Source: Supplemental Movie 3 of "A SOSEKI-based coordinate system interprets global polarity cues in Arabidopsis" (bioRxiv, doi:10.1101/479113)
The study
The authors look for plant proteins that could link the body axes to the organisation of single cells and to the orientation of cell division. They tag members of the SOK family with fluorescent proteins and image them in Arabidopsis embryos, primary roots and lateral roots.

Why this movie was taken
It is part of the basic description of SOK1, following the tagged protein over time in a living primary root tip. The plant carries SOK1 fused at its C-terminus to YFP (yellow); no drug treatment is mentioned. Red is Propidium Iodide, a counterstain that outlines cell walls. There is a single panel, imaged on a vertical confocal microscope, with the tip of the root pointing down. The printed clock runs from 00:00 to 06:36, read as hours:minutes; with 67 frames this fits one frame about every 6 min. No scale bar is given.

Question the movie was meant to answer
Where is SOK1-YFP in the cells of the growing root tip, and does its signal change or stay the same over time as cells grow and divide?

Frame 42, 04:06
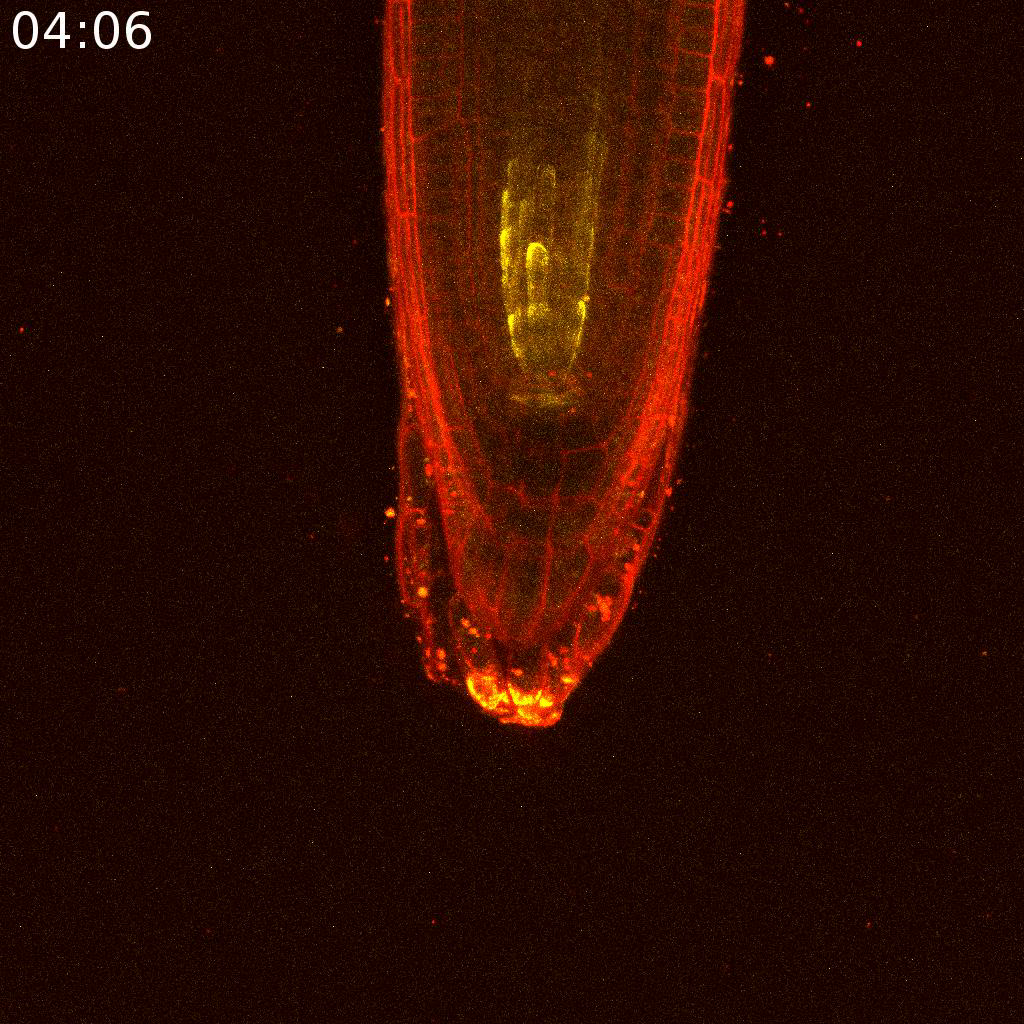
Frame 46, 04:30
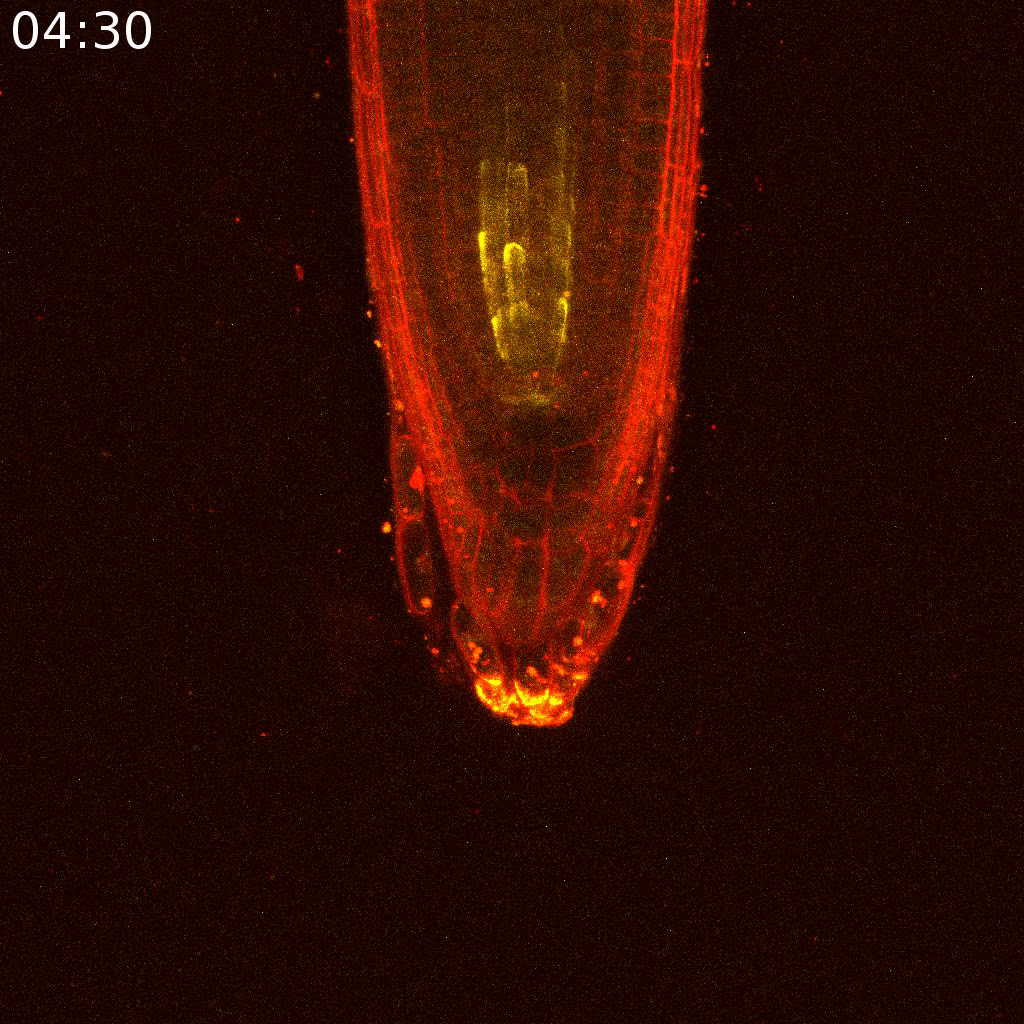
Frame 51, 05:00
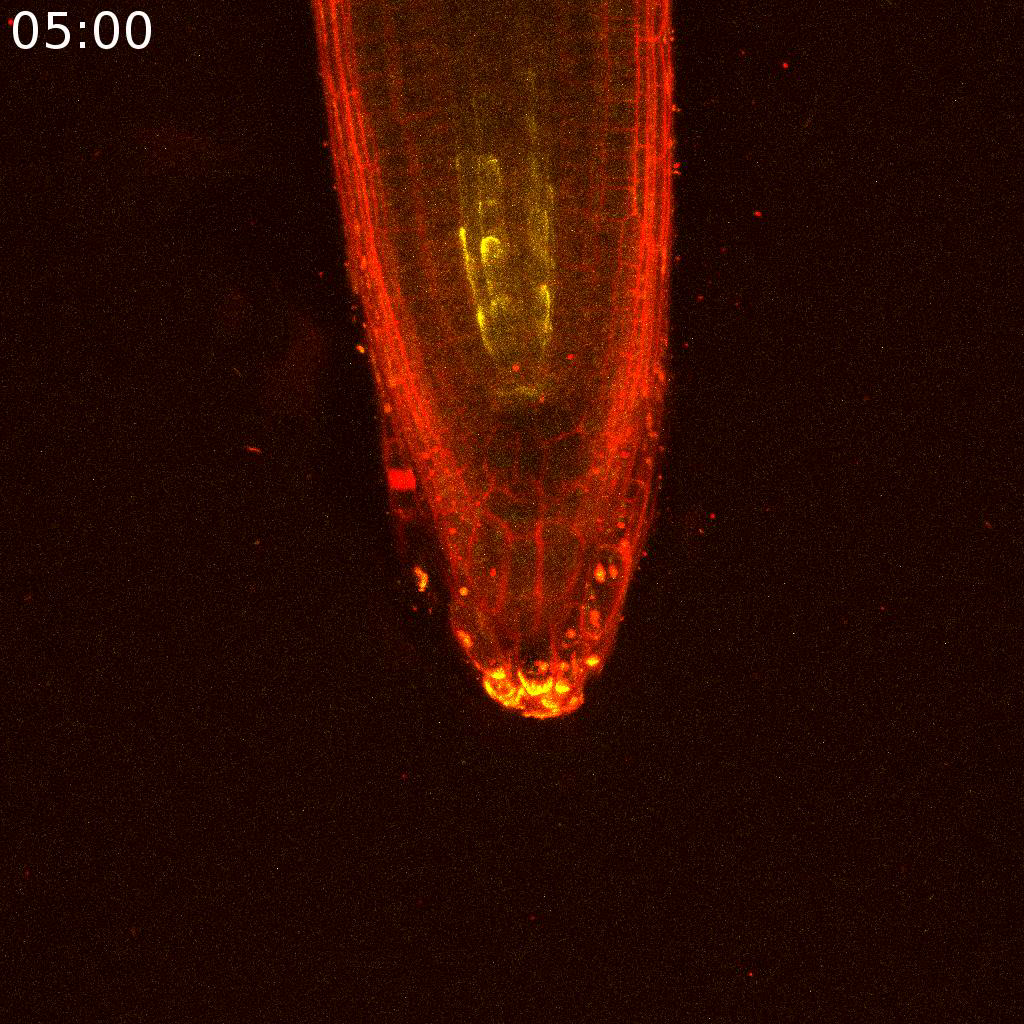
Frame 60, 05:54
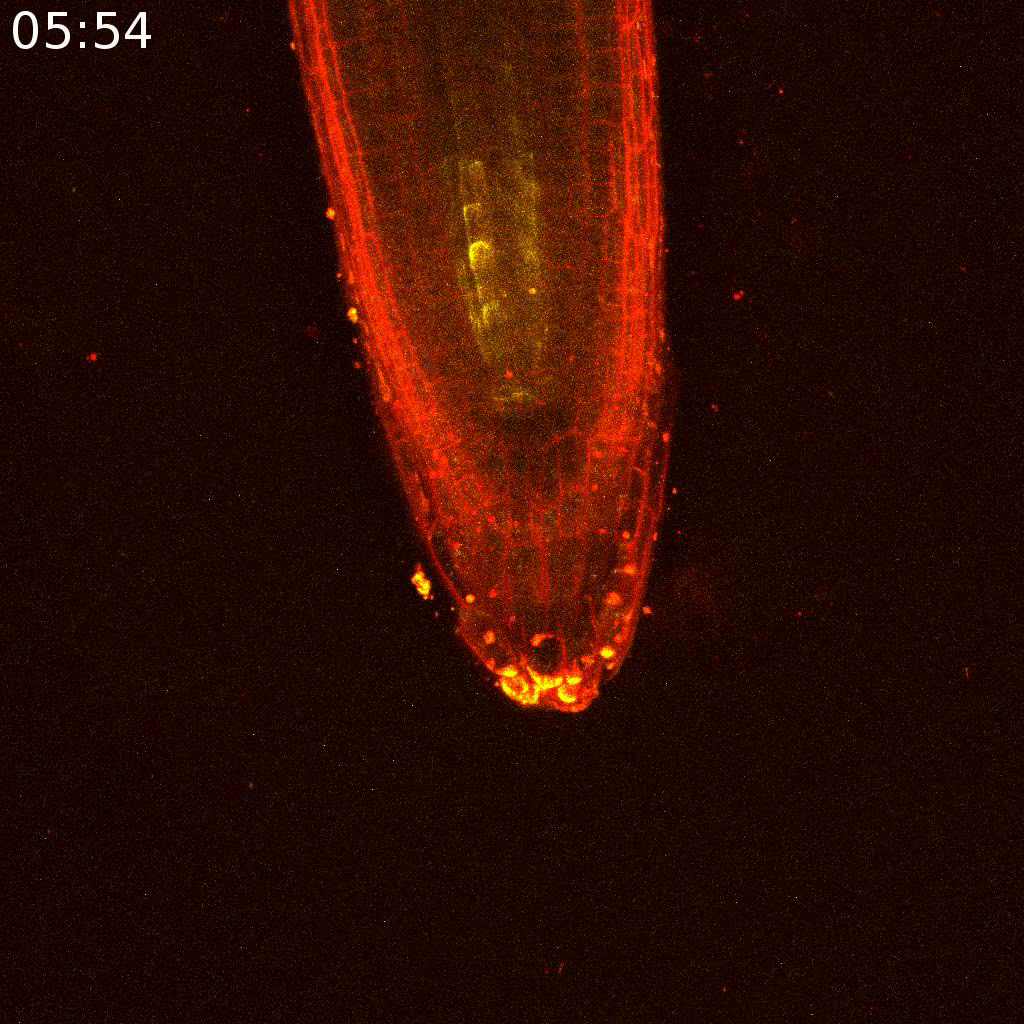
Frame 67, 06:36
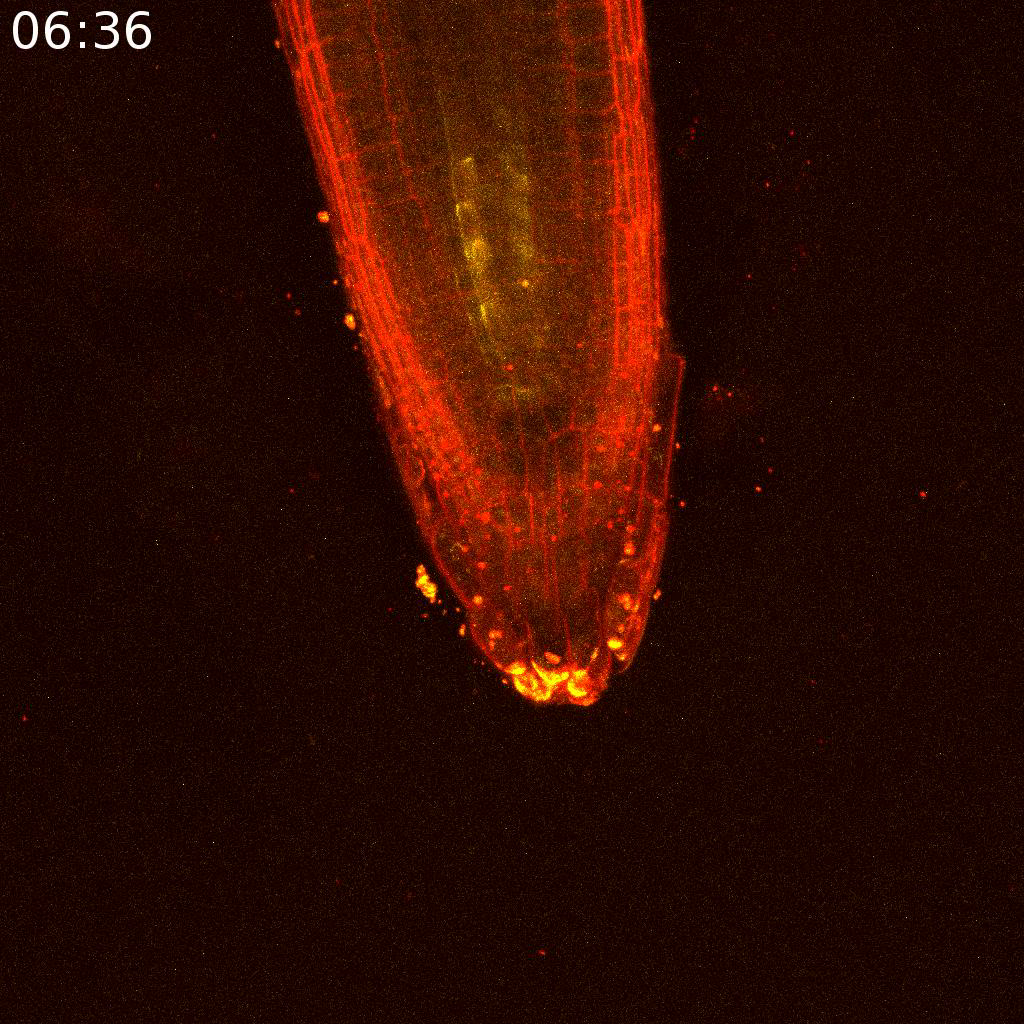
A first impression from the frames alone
A new SOK1-YFP mark builds up midway along one stele cell length and becomes a hooked corner. Frames: until about 04:30 there is only a lateral line between the core hook and the cap above. A transverse band then appears near the midpoint, strengthens over roughly 30 min, and bends down the outer side like the older hooks. It holds while most other stele signal dims, so general brightening or focus does not easily explain it. Inference: this may be SOK1 polarity set up anew at the shootward end of a lower daughter cell after a transverse division. That is the event the movie was meant to test and the notes leave open. A neighbouring cell entering the section is the main alternative.

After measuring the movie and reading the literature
Polarity mark appears mid-cell, perhaps after a division
In one cell of one root, a corner-marking protein appears halfway along the cell, which the authors already print as a cell that divided; the single, shifting optical slice fits that reading but cannot prove that a new wall formed or when the mark was made.

SOK1-YFP marks the shootward, outer corner of young vascular cells. Is the mark that appears halfway along one stele cell a corner rebuilt after division? The decisive tests, a z-stack and a resolved new wall, are missing, and this is one cell in one root.

What is seen: with the core hook tracked, a transverse band rises midway between hook and next cap. Contrast is about 0 in frames 30-35, 17 in 46-48 and 36 in 57-61; control positions shootward stay between about -9 and +4. A thin line gains a bright left corner while the hook fades.

For division: in frames 15-21 the cell's cap and sides are visible without a band; in frames 50-60 they are visible with one. The cap fell below half by frame 24 and later returned to 60 of 98 units. The band gives equal halves.

Against: loss of a mark is common here. Of ten marks tracked, eight fell below half their peak and only this one clearly returned. The cell above lost its cap almost in step and never regained it. Two outer cells and the neighbouring patch left the section at frames 45.7, 52.1 and 47.1, the QC-region mark halved near frame 35, and the hook moved 13-14 px relative to both root edges at near-constant root width, as a roll or oblique shift would give. A neighbouring file had a mark at the same height beforehand. Cap loss to band takes about 2.3 h.

The wall test is inconclusive. The red residual at the band is about 5 against a placebo SD of 1.4, but the old wall at the cap gives only 2-3, so the method misses a known stele wall.

I put division with rebuilding at 55% and section change alone at 40%. How SOK1 is rebuilt, and how fast, is untested.

It is not new. Fig 2q prints this movie at 02:00, 02:24 and 05:06 with asterisks on this cell and then on its two halves, and the text says the signal disappears at division and is quickly re-established. Extended Figs 2, 4 and 6 show static SOK1 patterns and drug treatments, not this event. Movie 2 shows a comparable loss and return by eye, in lateral-root cells of different geometry. What is added is a caution: the primary-root still series cannot, on this single shifting plane, separate slow rebuilding from late entry into view. A z-stack series with a membrane marker would decide it.

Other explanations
A. Section drift or root roll brings an existing wall or neighbouring cell edge into view: about 40%.
For: outer-left cell A, the left-neighbour patch and outer-left cell B are lost with half-times at frames 45.7, 47.1 and 52.1. The QC-region mark falls from 248 to 110-137 in frames 34-37. The hook moves 13-14 px relative to both root edges over frames 34-67 at near-constant width 331-333 px. The upper cap's left half brightens before the band (half-time 40.5). The neighbouring file had a mark at the same height. 7 of 8 lost marks did not clearly return.
Against: no band in this cell in good sections before frame 22; the band is centred within a continuous outline. Outer-tissue correlation shows no single refocus jump, but cannot exclude gradual drift.
B. SOK1 on the cell plate itself: about 3%. The line precedes the corner, but there is no plate marker and nothing in the paper supports it.
C. Gain, display or bleaching: about 1%. Whole-frame means are nearly flat and neighbours fade.
D. Tracking artefact: about 1%. The band is visible in raw frames.

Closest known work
Nearest opened: the source preprint 10.1101/479113 (no PMC id; read). Same cell, same event, same reading. What is left as new: only the timing (about 2.3 h from cap loss to band) and the measured section-shift confound.
PMC7042713 (opened at search terms): SOK DIX polymerisation drives polar complex assembly. Same protein; the passages returned show no time-course of re-establishment after division.
PMC10328556 (not opened, abstract opening only): a stomatal polarity domain is inherited unequally through division; here the mark appears lost and rebuilt.
PMC7318577 (not opened, abstract only): review of cell-edge polarity domains.

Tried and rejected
First red-minus-bleed picture: no wall seen, and old stele walls not clear either. Quantified version: weak residual at the band, but it misses the known cap wall, so it counts neither way; the bleed fit was also flagged as poorly conditioned. First registration crashed on a library argument. Half-time fits to side lines were meaningless and not used. Outer-tissue correlation found no refocus jump, but it dates no plane change and was not tested on a known one. Literature searches found nothing closer than the source. The published journal version was not returned and not read. The earlier 65% for division was lowered after the mark count.

